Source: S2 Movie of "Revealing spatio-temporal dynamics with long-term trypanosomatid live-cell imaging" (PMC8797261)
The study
The authors confine Trypanosoma brucei, a highly motile parasite with a flagellum attached along its cell body, in small volumes of liquid medium inside cast agarose microwells. The cells are kept in the imaging plane without being immobilised, for long-term live imaging of cell events, including in cells with perturbed proteins.

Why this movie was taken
It tests a higher sampling rate on a single cell, after earlier runs at one image every 10 min. The cells are SmOx 427 procyclic (insect-form) cells, a 427 strain modified for tetracycline-inducible expression; no treatment is described for this movie. One panel, transmitted light (DIC) only, with no fluorescent marker. The square outline is a 50×50 µm well (depth 5 µm in the legends, 4 µm in the main text). 40×/1.3 NA oil lens, 30 ms exposures, one image every 15 s for 2 h according to the legend, which fits the 480 frames (the main text gives 7.5 h for this imaging). Scale bar 10 µm; no printed clock.

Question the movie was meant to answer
Can a single confined cell be followed at 15 s intervals, and what changes in its shape, movement and cell-cycle state can be seen over the recording?

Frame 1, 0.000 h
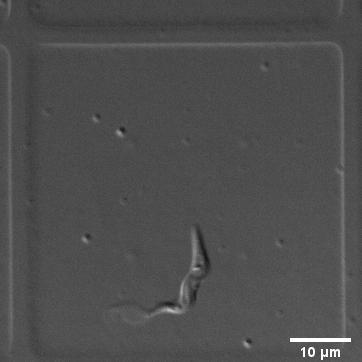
A single procyclic *Trypanosoma brucei* is swimming in a shallow pool of medium inside an agarose well. A corset of subpellicular microtubules keeps its body long and tapered. Its one flagellum emerges from a pocket near the posterior end and runs attached along the body to a free anterior tip. In other work, dynein-driven waves travel mostly from tip to base at roughly 10–20 per second, pulling the cell forward flagellum-first and bending the body. Before dividing, the cell builds a second flagellum beside the old one, segregates its kinetoplast and nucleus, then cleaves lengthwise from the anterior end. That cycle takes about 8–9 h, so 2 h covers only about a quarter of it. Images 15 s apart can track position, shape and division stage, but not individual beats.

Here the cell appears actively motile: its body is thrown into a series of bends, and the thin anterior end fades into a faint loop, probably because the flagellum moves during the 30 ms exposure, though it may also lie out of focus. The thicker, tapering end is the posterior. I see no cleavage furrow or separate second flagellum, so the cell is not visibly in cytokinesis; without DNA or flagellar markers, its earlier cell-cycle stage cannot be assigned.

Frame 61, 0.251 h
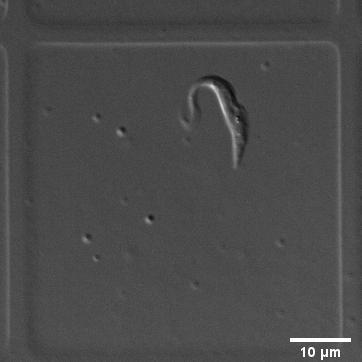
The parasite keeps swimming and repeatedly reorients, covering much of the well. Its thin anterior end reaches a side wall at about 0.04 h; within 30 s the cell is near the opposite side, and it is now back in the upper half with its posterior pointing the other way from the start. Similar positions at 0.17 and 0.21 h do not mean it lingered: in between it moves about 17 µm away and returns, with shifts of up to 17 µm in 15 s.

Its posture alternates between several shallow bends and one deep curve, as now, where the anterior half hooks back beside the body. In other work, tip-to-base waves drive forward swimming, while base-to-tip beats or pauses help trypanosomes turn. This hook may be such a turn, or a bend imposed by confinement; one snapshot cannot show wave direction. The microtubule corset evidently bends without losing the tapered form.

Traced along its bends, the body with its free tip stays near 28 µm, with no furrow or second flagellum visible, so I see no cell-cycle progression. Some specks never move and may be dirt in the optics; others relocate, by stirring or diffusion, which supports a fluid-filled well.

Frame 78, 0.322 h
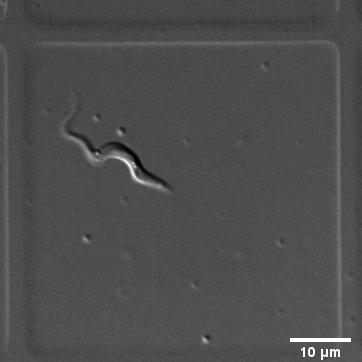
The parasite alternates between folding and straightening as it changes course. Its anterior half doubles back almost parallel to the posterior half at 0.263 and 0.296 h, yet opens again within 15-30 s each time, so these are transient, elastic bends rather than a fixed deformity. Both folds lie several micrometres from the side walls, which weakens the idea that wall contact imposes them and favours flagellum-driven turning, though the shallow floor and ceiling may contribute.

Turning and travelling are mixed on a timescale shorter than the sampling. Views 15 s apart put the cell anywhere from 3 to 30 µm from its last place, and its posterior can point almost the opposite way, as between 0.267 and 0.271 h. The net shift of about 20 µm between 0.284 and 0.296 h runs through the upper half of the well and back, so it is not a straight run. By 0.322 h the cell is again in the upper half, stretched into several successive bends with the flagellum leading. This posture fits a travelling wave, but its direction is unresolved. The largest shifts set a minimum speed of about 2 µm/s.

Refractile granules, possibly acidocalcisomes or lipid droplets, travel with the body. No furrow is visible.

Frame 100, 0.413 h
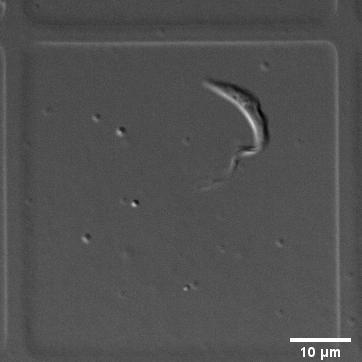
The parasite keeps changing heading within the 15 s between views, without a sustained straight run that this sampling can show. Its posterior swings to nearly the opposite bearing between 0.326 and 0.330 h and again between 0.397 and 0.401 h. Its anterior faces down at 0.338 h, approaches a side wall at 0.351 h, then points away by 0.367 h. The wall may redirect it there, but other turns occur in open medium. A tight anterior hook at 0.397 h precedes the second reversal and a net shift of about 28 µm into the opposite upper quadrant, consistent with a turn followed by swimming, though the path is unseen.

At 0.384 and 0.413 h the thick posterior half forms one smooth arc, while shorter bends occupy the slender anterior. The thicker body and its larger microtubule array probably resist bending more, so flagellar force deforms the anterior most. Fuzzy contours beside the body at 0.338-0.367 h probably reflect flagellar movement within the exposure; a short new flagellum cannot be excluded.

Traced along its bends, the cell with its free tip stays near 28-30 µm, without evident growth. No furrow is visible.

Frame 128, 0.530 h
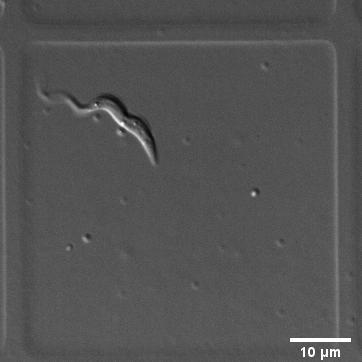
The parasite keeps relocating and turning, and its sharpest flexure returns repeatedly where the thick body narrows. The anterior bends there at 0.434, 0.451, 0.493 and 0.509 h while the posterior stays fairly straight, which supports the idea that flagellar force mainly deforms the more compliant anterior. The bend lies to the cell's right, as imaged, at 0.434, 0.451 and 0.509 h but to its left from 0.484 to 0.501 h, so the flagellum may steer both ways, or the cell may have rolled about its long axis, as swimming trypanosomes do in other work.

After the last bend the cell ends about 20 µm away and opened into successive curves, its free tip close to the side wall. It did not simply swim out of the bend: its posterior points alternately left and right in most of the intervening 15 s views. Shallow undulations now continue into the thick body, so it is not rigid; flagellar bending probably reaches it in weakened form.

Scalloped margins at 0.451 and 0.472 h probably mark the attached flagellum, though one cannot be distinguished from two. Length remains near 28 µm, without a visible furrow.

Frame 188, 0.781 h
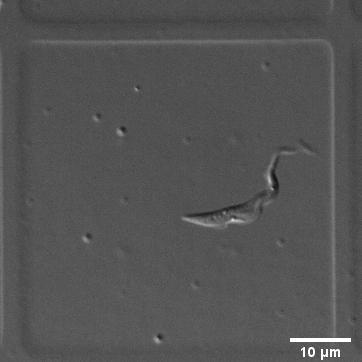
The parasite remains vigorously motile and keeps changing heading, ranging over most of the well. Positions taken minutes apart can lie only about 10 µm from each other after 0.614 h, but this is chance return, not slowing: in 15 s the cell still shifts by a median of about 9 µm and by as much as 25-28 µm, as in the preceding interval. Between 0.739 and 0.781 h the posterior tip ends within about 2 µm of its earlier place while the anterior has swung from one side to the other; in between, at 0.743 h, the cell is far down the well, so it left and came back rather than turning on the spot.

At 0.697 h a wavy ridge borders the thick body, and now the body looks broad, with a notched margin and an oblique ridge crossing toward the narrow anterior. These probably show the attached flagellum, which in other work follows a helical path, as the cell rolls to present another face. A short new flagellum could look similar.

Length stays near 29 µm without a furrow. Free particles shift by many micrometres, which diffusion alone could explain, so they are weak evidence of stirring.

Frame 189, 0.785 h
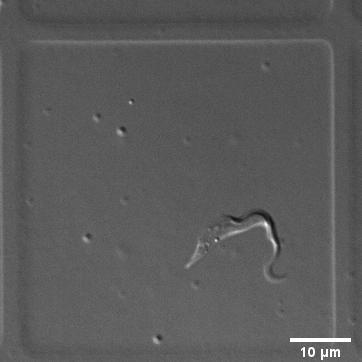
The parasite has changed posture and heading within one 15 s interval, its anterior now hooking to the opposite side of the body. The posterior tip ends about 8 µm from its earlier place and the body centre about 6 µm, which fits a pivot with little net progress. The interval is still long enough for well over a hundred flagellar beats at the rates known from other work, and for excursions of more than 20 µm seen in other intervals, so a departure and return cannot be excluded.

The main bend reverses from the cell's left to its right, as imaged, while the notched margin, probably tracing the attached flagellum, switches from right to left. Both flipping together fits a roll of about half a turn, though a reversed bend without rolling remains possible. The notch is also farther from the posterior tip, about 10-11 µm rather than 7, so it may be a different bend of the flagellum. Its dark, short projection could be that bend in profile or a new flagellum.

Posterior granules stand out, but the faint margin beside them probably reflects DIC orientation, not membrane damage. Length stays near 29 µm, without a furrow.

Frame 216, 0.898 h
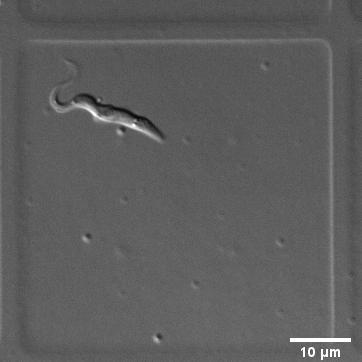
The parasite continues to combine long excursions with frequent reversals, with no sign of lost motility. It moves about 29 and then 19 µm over the first two steps of roughly a minute each, and up to 22 µm within 15 s. Between 0.823 and 0.843 h its posterior swaps sides three times in 75 s while the body centre shifts by only 1-13 µm per view, ending with the anterior curled into a C. Its free tip nearly touches a side wall at 0.860 h, and by 0.877 h the cell is about 25 µm away, which fits redirection there, though the path is unseen and the other reversals needed no wall.

Fine parallel contours along the C's outer edge, and a banded narrow region at 0.877 h, probably record flagellar movement within the exposure; a second flagellum remains possible. Now the heading has reversed again, and bends deepen from the nearly straight posterior toward the slender anterior, as expected for flagellar force acting on a tapering body. Length remains about 30 µm, without a furrow.

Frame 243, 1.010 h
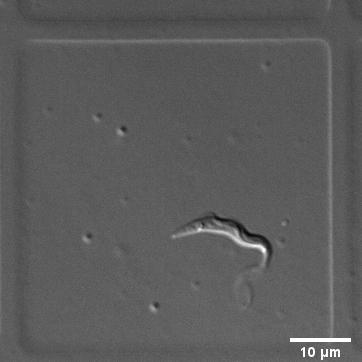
The parasite is still swimming strongly and turns by folding and reopening. Near the upper wall, its body opens from a sharp V at 0.919 h into an obtuse bend by 0.935 h, with the free tip roughly 2 µm from the agarose. A minute later it is about 20 µm away with its anterior facing down. The wall may have contributed to this redirection, but its next hook, at 0.973 h, forms in open medium, so contact is not required. Between 0.994 and 1.010 h its mid-body moves only about 5 µm while its two ends exchange sides, another near-reversal with little net travel.

A bright spot stays about 5 µm from the posterior tip in several postures, suggesting an organelle held in place as the corset flexes. It could be a granule or lie near the flagellar pocket; DIC cannot identify it.

The scalloped margin persists, now with a small projection about 7 µm from the posterior tip. It probably marks an attached-flagellum bend, though a short new flagellum remains possible. Length is about 30 µm, with no furrow.

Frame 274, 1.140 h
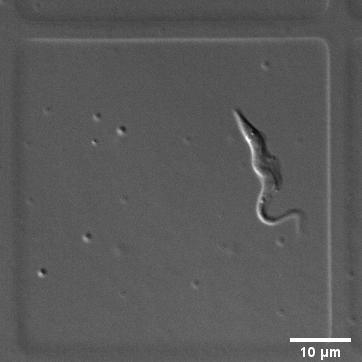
The parasite keeps swimming and reversing. It crosses about 23 µm, then heads toward a side wall with its free tip about 2 µm from the agarose at 1.052 h. By 1.077 h its anterior points back into the well, another turn where wall contact may have helped. Its ends also exchange sides between 1.119 and 1.140 h, with a mid-body shift of about 10 µm.

More telling is a thin structure that now stands out from the body. It bows outward in fine arcs at 1.098 h, forms a small hook at 1.119 h, and now borders a broad mid-body flap ending in a distinct point about 15 µm from the posterior tip. This strengthens the case for a short new flagellum, whose tip in procyclic cells is tethered to the old flagellum. A bulging bend of the single attached flagellum, blurred within the exposure, remains possible, so the projection's varying position cannot be read as growth.

The bright spot still sits about 5 µm from the posterior tip. Length stays near 29 µm, without a furrow.

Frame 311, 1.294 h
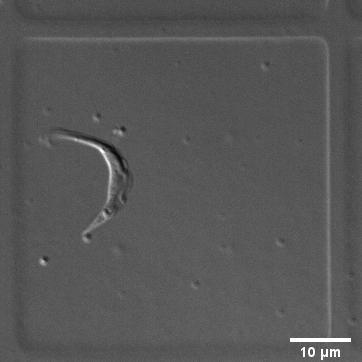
The parasite remains strongly motile, shifting by about 8 µm in a typical 15 s and by up to 27 µm. Its heading nearly reverses between 1.140 and 1.165 h with a net displacement of about 6 µm, but it moves up to 14 µm per view in between, so this is travel and return rather than a pivot. It then ranges across the well again, passing through U-shaped and hooked postures before the present C.

This C differs from earlier hooks because bending extends through the thick mid-body in one smooth arc, with few short waves in the anterior. It could be a sustained turn, a pause or one phase of a large wave.

Thin contours follow the C's outer edge, beginning just anterior to a round structure about 5 µm from the posterior tip. That recurring position fits the flagellar pocket region, though a granule remains possible.

The mid-body flap seen at 1.140 h returns at 1.161 h, again ending abruptly, about 12 µm from the posterior tip, and a broad ridged mid-body recurs at 1.257 h. A step that recurs at a similar place favours a structure fixed to the body, such as the tip of a new flagellum, over a passing bend; in the C it is not distinct. Length stays near 29 µm, without a furrow.

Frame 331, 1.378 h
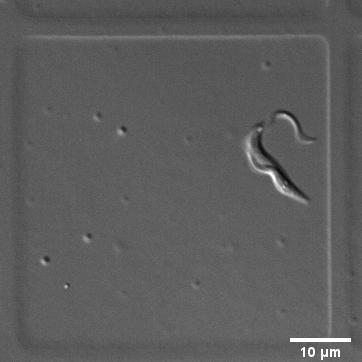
The parasite is still swimming vigorously, and the smooth C has given way to short, steep waves, so that posture was transient rather than a lasting pause or stiffening. By 1.307 h, and again at 1.365 h, its slender anterior is thrown into successive S-bends while the posterior stays nearly straight. Its mid-body shifts about 20 µm per view, then slows to about 6 µm as it folds into a U near the upper wall at 1.349 h, and then covers another 24 µm. Now its anterior hooks toward a side wall.

The anterior looks detached, but the two parts line up and together measure about 28 µm. The break is probably a thin stretch running along the DIC shear axis, where contrast vanishes, or leaving focus.

A ridge bows around the outer mid-body, beginning about 8 µm from the posterior tip. This is probably the attached flagellum seen edge-on; a new flagellum remains unresolved. I see no furrow.

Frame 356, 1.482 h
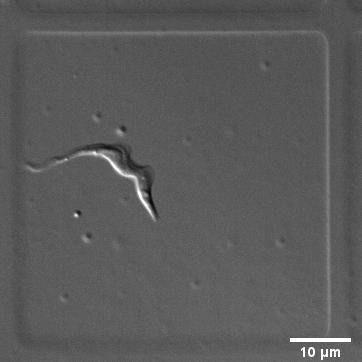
The parasite keeps cycling between travelling and turning, showing how extreme a fold the microtubule corset tolerates. Its body centre shifts about 30 µm in the first minute, then 15-20 µm per view as it reverses heading several times. Tight folds come and go quickly: nearly parallel halves appear at 1.403, 1.415, 1.445 and 1.466 h, and each is looser or open 15 s later. The hairpin at 1.466 h therefore does not grow from the U at 1.449 h, since the cell opens in between; each fold forms and releases separately. By the last view the anterior reaches a side wall.

A hairpin's two tapered arms resemble a dividing cell, but it reopens as one unbranched body, so this was not cleavage. The anterior is continuous again after 1.378 h, confirming the apparent break was optical.

A scalloped ridge, starting about 8 µm from the posterior tip, now follows the body bends, as expected for an attached flagellum transmitting its waves to the corset. Fine parallel contours at 1.411 and 1.466 h could be the flagellum recorded at successive positions within 30 ms, or a second flagellum. Length remains about 28 µm, without a furrow.

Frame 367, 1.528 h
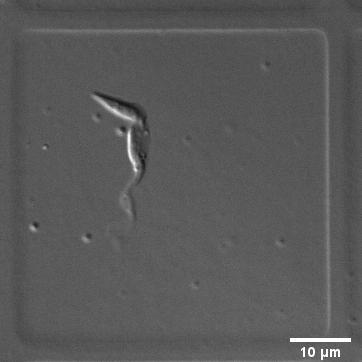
The parasite is turning repeatedly beside one wall, with little net travel. Twice its free tip reaches or nearly reaches the agarose, at 1.482 and 1.511 h. Each time, 30 s later, the anterior has curled away into a C or arch while the mid-body shifts only about 4-6 µm. This repetition strengthens the idea that wall contact helps redirect the cell, but its ends also exchange sides within 15 s at 1.499-1.503 h, with no tip contact visible in either view.

The posterior fades at 1.503 h and is crisp again by 1.511 h, so it probably tilted out of focus or moved during the exposure.

Now the anterior faces down the well, and the sharp bend lies about 8 µm from the posterior tip, within the thick body. Flexure is therefore less confined to the slender anterior than earlier notes implied. The faint, leaf-shaped anterior loop is probably the flagellum beating within 30 ms. Parallel ridges at 1.511 h leave a second flagellum unresolved; I see no furrow.

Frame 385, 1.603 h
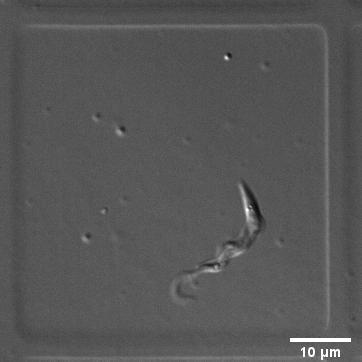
The parasite leaves the wall where it had lingered and resumes wide excursions, so that pause in travel was temporary. The departure is abrupt, with a shift of about 26 µm between 1.541 and 1.545 h, after which the cell works mainly in the opposite half of the well. Over six 45 s steps, its mid-body shifts roughly 6, 27, 8, 24, 9 and 19 µm. Its heading changes markedly even across the long shifts, so turning and travelling are evidently combined within 45 s.

The anterior extends as a single slender, wavy process at 1.566 and 1.578 h while the thick body curves more broadly. This fits one flagellum reaching the front and force acting on a tapered corset, but a short new flagellum farther back remains possible.

At 1.591 h the body looks pinched about 9 µm from the posterior tip, yet it is now continuous there, so this was probably a twist or DIC contrast loss, not cleavage. The ridged, flap-like mid-body now probably reflects flagellar bending and twist. The bright spot remains about 5 µm from the posterior tip; length is near 30 µm, without a furrow.

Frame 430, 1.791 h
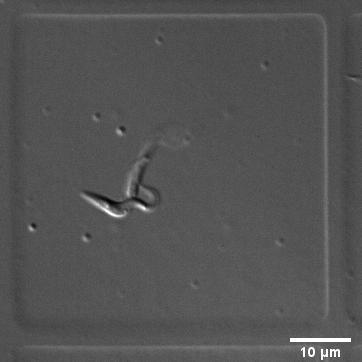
The parasite is entering cytokinesis while still swimming across the well. A hair-thin side branch first stands clear of the mid-body at 1.662 h, about 13 µm from the posterior tip. It is 4-5 µm long, and it appears on either side of the body without lengthening until about 1.729 h. Its uniform thinness fits the free tip of a new flagellum that has let go of the old one. In other work the flagella connector tethers that tip, and severs at variable points during cytokinesis (PMC6771564).

The body itself then splits. The branch is about 7 µm long at 1.745 h and about 10 µm by 1.762 h, now with a thick base carrying the thin tip, which fits a furrow cutting back from the anterior and freeing the new daughter's front end.

Now one arm continues to the blurred, beating flagellum while another curls into a loop; both join an undivided posterior about 8 µm long. A single body looped over itself is unlikely, because a fork is clear at 1.770 and 1.783 h.

New flagellum growth starts about 3.6 h before division ends in other procyclic cultures (PMC6771564), so this cell probably began the recording already biflagellate, and some earlier parallel ridges and flaps were probably the new flagellum.

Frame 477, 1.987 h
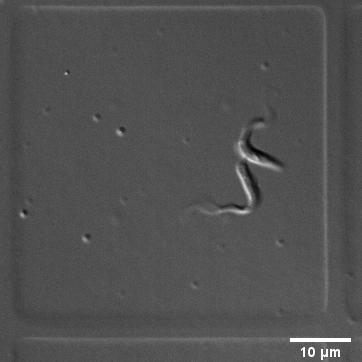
The parasite is now far into cytokinesis: two slender bodies, each with its own flagellated anterior, stay joined at one narrow point. The side arm is over 10 µm long by 1.825 h and curls independently. By 1.833 h the junction is already narrow, so this stage has lasted at least 9 min, and the fork persists through every later posture.

One daughter's tapered posterior meets the other's side, about 7-8 µm from that daughter's free posterior tip. In other work on procyclic cells this is the pre-abscission arrangement: the old-flagellum daughter forms such a new posterior end, joined by a thin cytoplasmic bridge to the side of the new-flagellum daughter, which keeps the original end (PMC4159584). This suggests that the "undivided posterior" at 1.791 h already belonged largely to the new-flagellum daughter. Each body now measures roughly 18 µm along its bends.

The pair is not slowed by division. It shifts by a median of about 14 µm in 15 s, and by up to 31 µm, against about 8 µm in the preceding interval. The two anteriors often point different ways, which may help break the link. Abscission is not seen: the contact is probably the bridge, though DIC cannot distinguish that from touching membranes.

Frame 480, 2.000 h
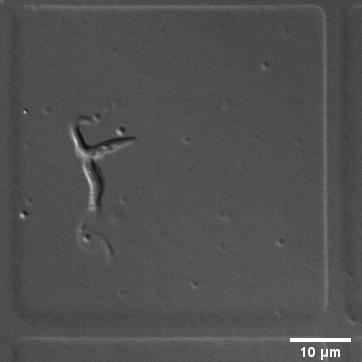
The two daughters are still joined when the recording ends, in a late pre-abscission stage. Their anteriors point in roughly opposite directions at successive 15 s samples, and the pair moves about 9, 10 and 20 µm, so it is not stalled; opposed swimming probably strains the last connection, although no force is measured here. The link survives while the angle between the daughters changes freely, and at 1.992 h it appears as a short, narrow neck, which favours a bridge over simple touching. In other work, procyclic cells with paralysed flagella fail at this final step and can be rescued by mechanical agitation (PMC1579245), so flagellar beating helps separate daughters.

A bright spot remains about 5 µm from the free posterior tip, where it sat before division. This supports that daughter having inherited the original posterior end, hence probably being the new-flagellum daughter.

The other daughter's anterior looks interrupted, probably by lost focus or rapid movement. The new flagellum's tip stood clear about 20 min ago and the junction has been narrow for at least 10 min, so cleavage was largely captured but abscission was not.

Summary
A procyclic *T. brucei* swims by passing flagellar force into a tapered, elastic microtubule corset. The slender anterior bends most, although the thick body can fold too. From 0 to about 1.65 h, this roughly 28-30 µm cell kept relocating and turning, often reversing within a single 15 s interval. It used hooks and C-bends, and brief hairpins that loosened or opened within 15-30 s, sometimes near a wall and often in open medium. A pointed mid-body flap at 1.140 and 1.161 h was probably an early sign of the second flagellum.

Division then became visible while the cell swam. At 1.662 h a hair-thin branch, probably the tip of the new flagellum, came free of the old one and stayed 4-5 µm long until about 1.729 h. The branch then gained a thick base and reached about 10 µm by 1.762 h, fitting a furrow cleaving from the anterior. By 1.833 h two flagellated daughters met at one narrow point, and they were still joined at 2.000 h. Some specks kept their place in the image while the well drifted several micrometres, so they are probably dirt in the optics; only the relocating particles support a fluid-filled well.

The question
Partly answered. One cell can be followed at 15 s intervals for 2 h: it stays within the well, remains motile and proceeds to divide. Shape and heading changes are clear, including near-reversal within 15 s (0.785-0.789 and 1.499-1.503 h). Even 15 s is too coarse for the path: successive shifts have a median of about 9 µm and reach 32 µm (at least 2 µm/s), and after about 90 s the cell's position is nearly as unrelated to its start as two random views. Apparent slow phases in views taken minutes apart can therefore mislead. Beat direction and true speed remain unresolved. Cytokinesis is convincing, with flagellar release from 1.662 h, a split body from about 1.76 h and a persistent fork to 2.000 h. Earlier cell-cycle state is unclear in DIC, which did not separate one flagellum from two and shows neither DNA segregation nor abscission; timing from other work (PMC6771564) implies two flagella from the start. Without an unconfined comparison, this cannot show that confinement leaves behaviour or cycle timing unaltered.

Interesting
1. Division passes through steps of unequal length. The free flagellar tip shows little lengthening for about 4 min, the split runs back over about 6 min (1.729-1.833 h), yet the narrow link lasts at least 10 min. Abscission may be a separate, limiting step. Moderately sure of the order; projection and posture affect the times, and one cell is one example. Test with flagella-connector, membrane and microtubule markers, plus photobleaching of cytosolic GFP in one daughter to test continuity.

2. The joined pair moves farther than the cell did just before, a median of about 14 µm per 15 s after 1.79 h against about 8 µm over the preceding hour or more. The start of the movie was intermediate, at about 11 µm. Two freely beating flagella could explain this, and their opposed headings may strain the bridge. The rise is clear in this cell; the cause is a guess. Test with more cells at higher frame rate and with inducible motility knockdown, timing abscission.

3. One daughter's tapered posterior joins the other's side 7-8 µm from its free tip, and a bright spot persists about 5 µm from that tip. The latter daughter probably inherited the old posterior and the new flagellum, as in other procyclic cells (PMC4159584). Moderately sure of geometry, less of identity. Test by pulse-labelling the old flagellum and tagging kinetoplasts and posterior-end proteins.

